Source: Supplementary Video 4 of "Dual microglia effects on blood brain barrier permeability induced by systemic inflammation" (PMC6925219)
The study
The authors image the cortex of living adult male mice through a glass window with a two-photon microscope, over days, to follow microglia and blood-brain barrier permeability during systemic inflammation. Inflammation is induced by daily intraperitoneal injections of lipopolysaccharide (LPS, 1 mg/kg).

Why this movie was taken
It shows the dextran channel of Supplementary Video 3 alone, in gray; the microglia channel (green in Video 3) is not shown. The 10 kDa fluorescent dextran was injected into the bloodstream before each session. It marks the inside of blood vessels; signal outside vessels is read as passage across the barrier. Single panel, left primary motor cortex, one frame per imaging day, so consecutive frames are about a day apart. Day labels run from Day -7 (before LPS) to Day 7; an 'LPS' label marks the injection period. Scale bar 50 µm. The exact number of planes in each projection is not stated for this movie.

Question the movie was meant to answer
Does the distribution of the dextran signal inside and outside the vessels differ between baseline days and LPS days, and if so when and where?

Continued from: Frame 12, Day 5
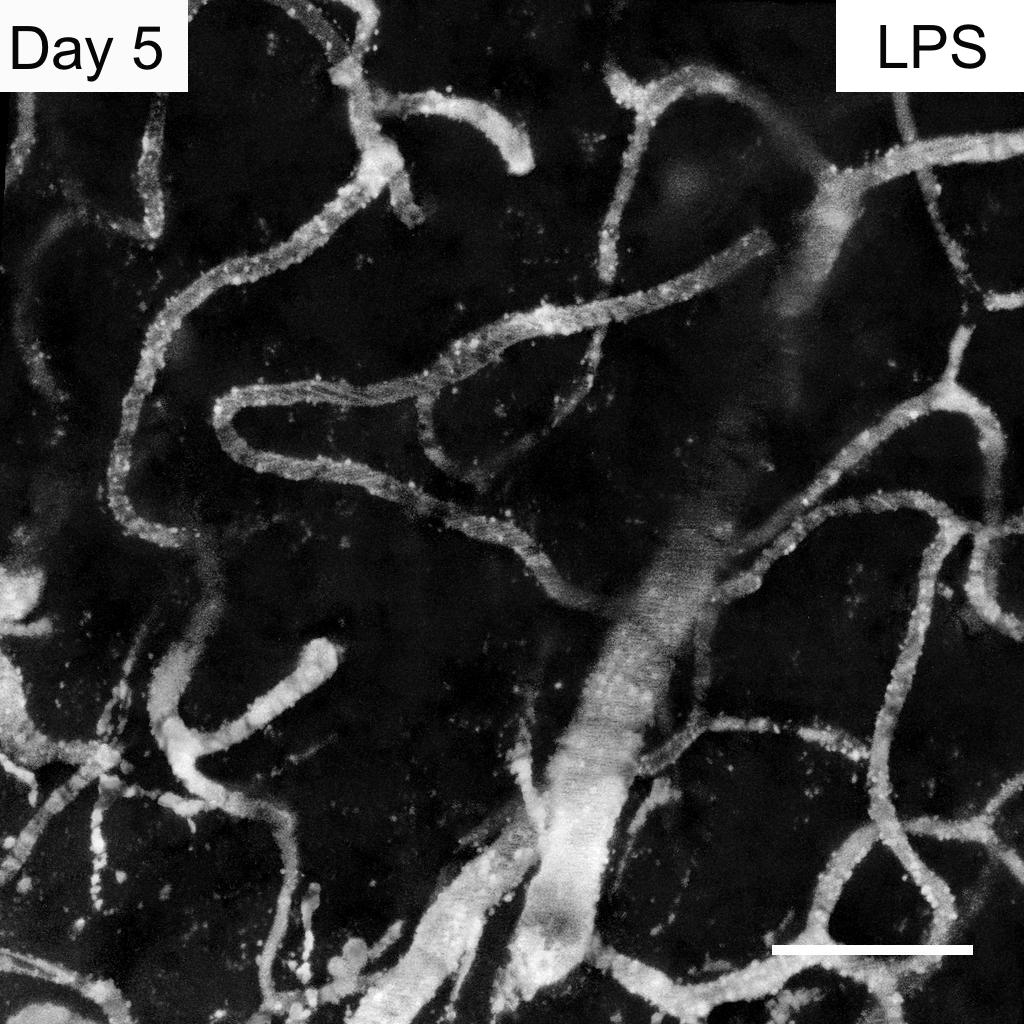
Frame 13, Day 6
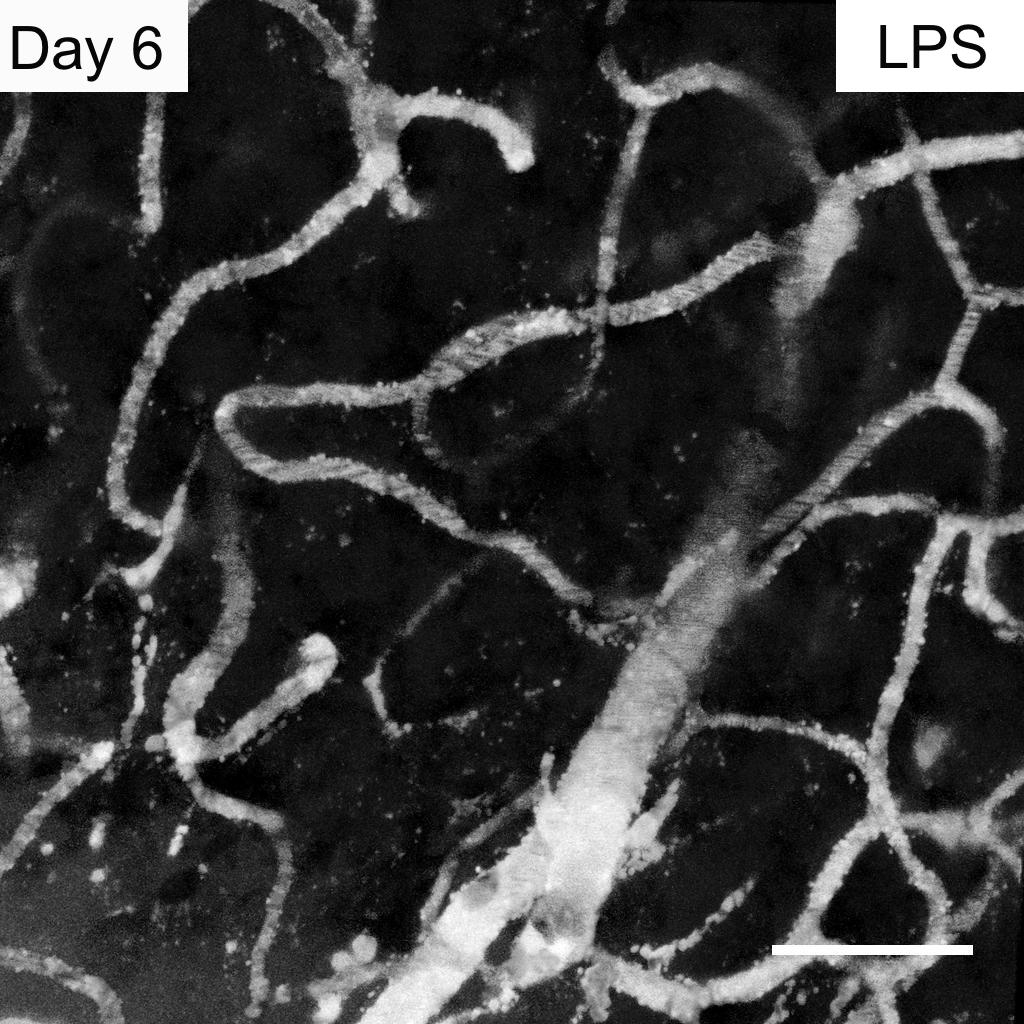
The barrier is leaking more on Day 6 of LPS: diffuse dextran signal rises again throughout the parenchyma, about doubling since Day 5 around the lower-left vessels and increasing more modestly between the upper vessels. Plasma is only slightly brighter, so stray light cannot account for it. A rounded dark gap in the lower-left haze would fit a cell body excluding dextran from an extracellular pool. The strong regional difference argues against a display offset alone, though tissue near the surface or out-of-focus light could exaggerate it.

Deposits grow too. Granular clusters appear where the hairpin meets the trunk and beside the lower trunk, while an angular, tapering body lies against the left loop. Phagocytes or other perivascular cells loaded with dextran are likely. The new thin, bent strand below the hairpin could be a cell process or a narrow capillary.

Wall puncta stand out less along the brighter hairpin, where blood-cell streaks indicate continued flow, while the right side of the central loop has dimmed further. Rounded dextran-poor patches return in the lower trunk and its branch; the branch patch matches a body carrying the microglia marker in the companion movie, so it may be a monocyte or other myeloid cell in or on the lumen.

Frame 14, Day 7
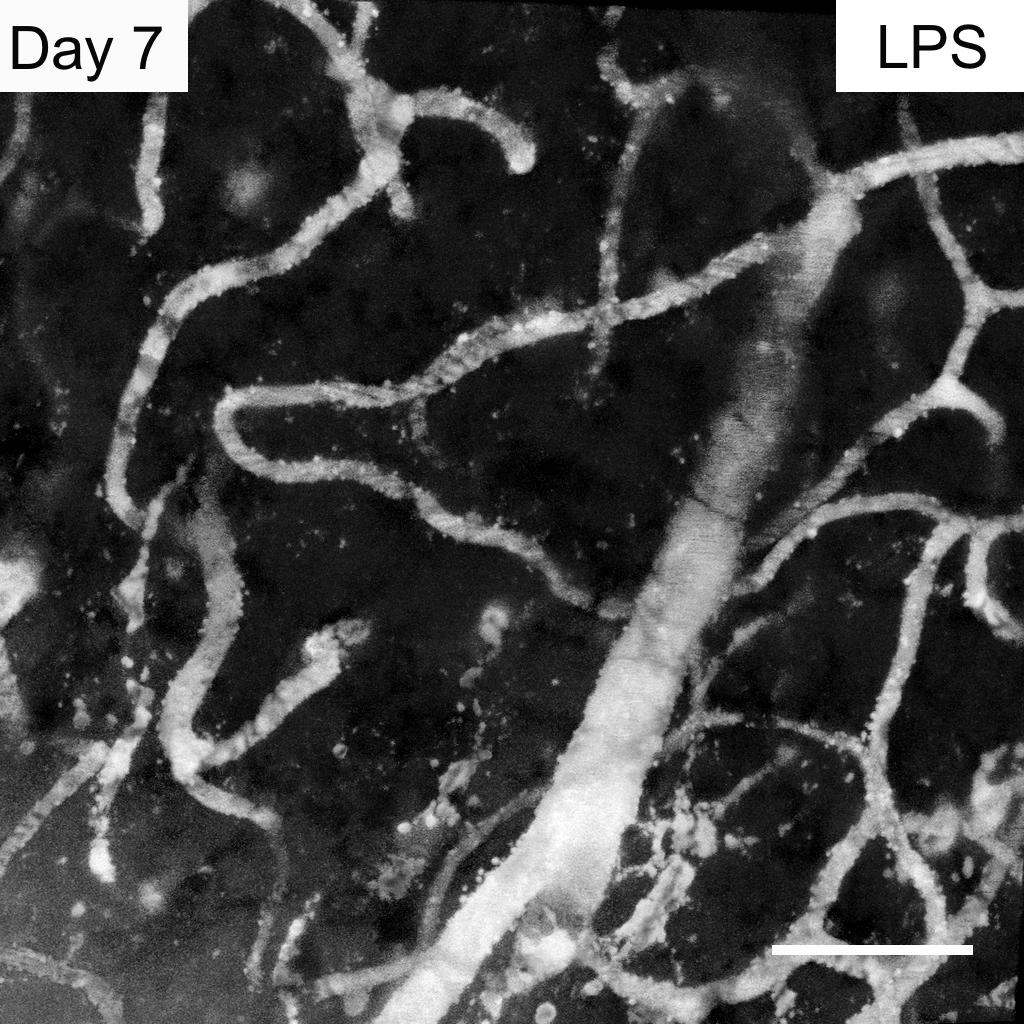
By Day 7 of LPS dextran leakage is at its highest: the diffuse signal fills the whole field, at two to three times baseline between the upper vessels and about five times baseline around the lower-left vessels, while plasma is no brighter than on Day 6. Free dextran in the tissue is the likeliest source, with out-of-focus light a lesser contributor. The gradient suggests that the lower-left tissue leaks most, clears least, or lies nearer the surface.

Cell-sized deposits are also at their most extensive. Beside the lower trunk, the Day 6 cluster has become a lobulated network about 40 µm long, including an elongated body with a dextran-poor core. Left of the trunk, granular clumps and a ring-shaped body about 8 µm across form a broken chain. Bright rims around dark centres would fit phagocytes with dextran in vesicles around an unlabelled nucleus. In the companion movie the network holds less microglia marker than its surroundings, so its main lobes are probably not microglial cell bodies.

The right side of the central loop is now only a fragment, and the hairpin carries the flow. The bent strand below it has gone, which argues against a stable capillary unless depth explains it; the now-continuous upper trunk shows that depth did shift. The left loop carries dextran-poor bands, perhaps slow blood cells.

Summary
Cortical endothelial cells form a barrier that should keep plasma dextran in the lumens. Pericytes, astrocyte endfeet and perivascular phagocytes surround them. At baseline (Day -7 to -1) the barrier held: parenchyma stayed nearly black up to the walls, although discrete deposits outside vessels came and went, including a bright body on Day -4. Puncta had appeared on vessel walls by Day -6, probably dextran in endocytic vesicles.

Through Day 3 of LPS the tissue between vessels stayed near its baseline level. On Day 4 a faint diffuse signal rose across the field; it persisted on Day 5 and climbed on Days 6 and 7, most strongly around the lower-left vessels. Plasma brightness stayed close to its baseline range, so free dextran leaving the blood is the likeliest reading. Beaded strings flanked vessels by Day 5, and by Day 7 a lobulated network lay beside the trunk. Wall puncta on capillaries did not clearly exceed late baseline. Blood-cell streaks in many vessels indicate continued flow.

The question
Yes, outside the vessels. Diffuse signal was flat at baseline and through about Day 3, rose field-wide from Day 4, and by Day 7 reached two to three times baseline between the upper vessels and about five times around the lower-left ones. Cell-sized deposits fluctuated throughout; beside the lower trunk they clearly exceeded baseline only on Days 6-7. Inside vessels, no consistent LPS-specific change appears, since plasma brightness varied throughout.

Days -1, 3, 4, 6 and 7 show the sequence best. The companion saline movie shows no comparable rise, which argues against repeated imaging and injection alone, but it is one field in another animal. Shifting depth and display scaling remain caveats, and the route across the endothelium is unseen. After LPS in mice, electron microscopy found more endothelial vesicles with tight junctions apparently unaltered (PMC9862046), so transcytosis is plausible.

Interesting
1. A capillary link was lost and flow rerouted. The link from the left loop was cut between Days -3 and -2, left a stub that shrank by Day -1, and was gone by Day 1; the hairpin's upper limb then opened and the central loop regressed to a fragment. Pruning fits, and it began before LPS. Confidence is moderate; full stacks with an endothelial label and line-scan flow would test it.

2. The large deposits may not be microglia. In the companion movie, the Day -4 and Day 7 bodies are not enriched in the microglia marker. Border macrophages or leptomeningeal lymphatic endothelial cells, which can internalize 10 kDa dextran from cerebrospinal fluid (PMC6989586), are candidates if this tissue lies near the pia. Confidence is low; CD206, LYVE1 and PROX1 staining would identify them.

3. Some rounded gaps in the trunk and its branch (Days 4 and 6) match bodies carrying the microglia marker, so they may be monocytes adhering to a venule. A faint match on Day -5 suggests this is not unique to LPS. Confidence is moderate for a cell and low for its type; CCR2 labelling with rapid imaging would test it.

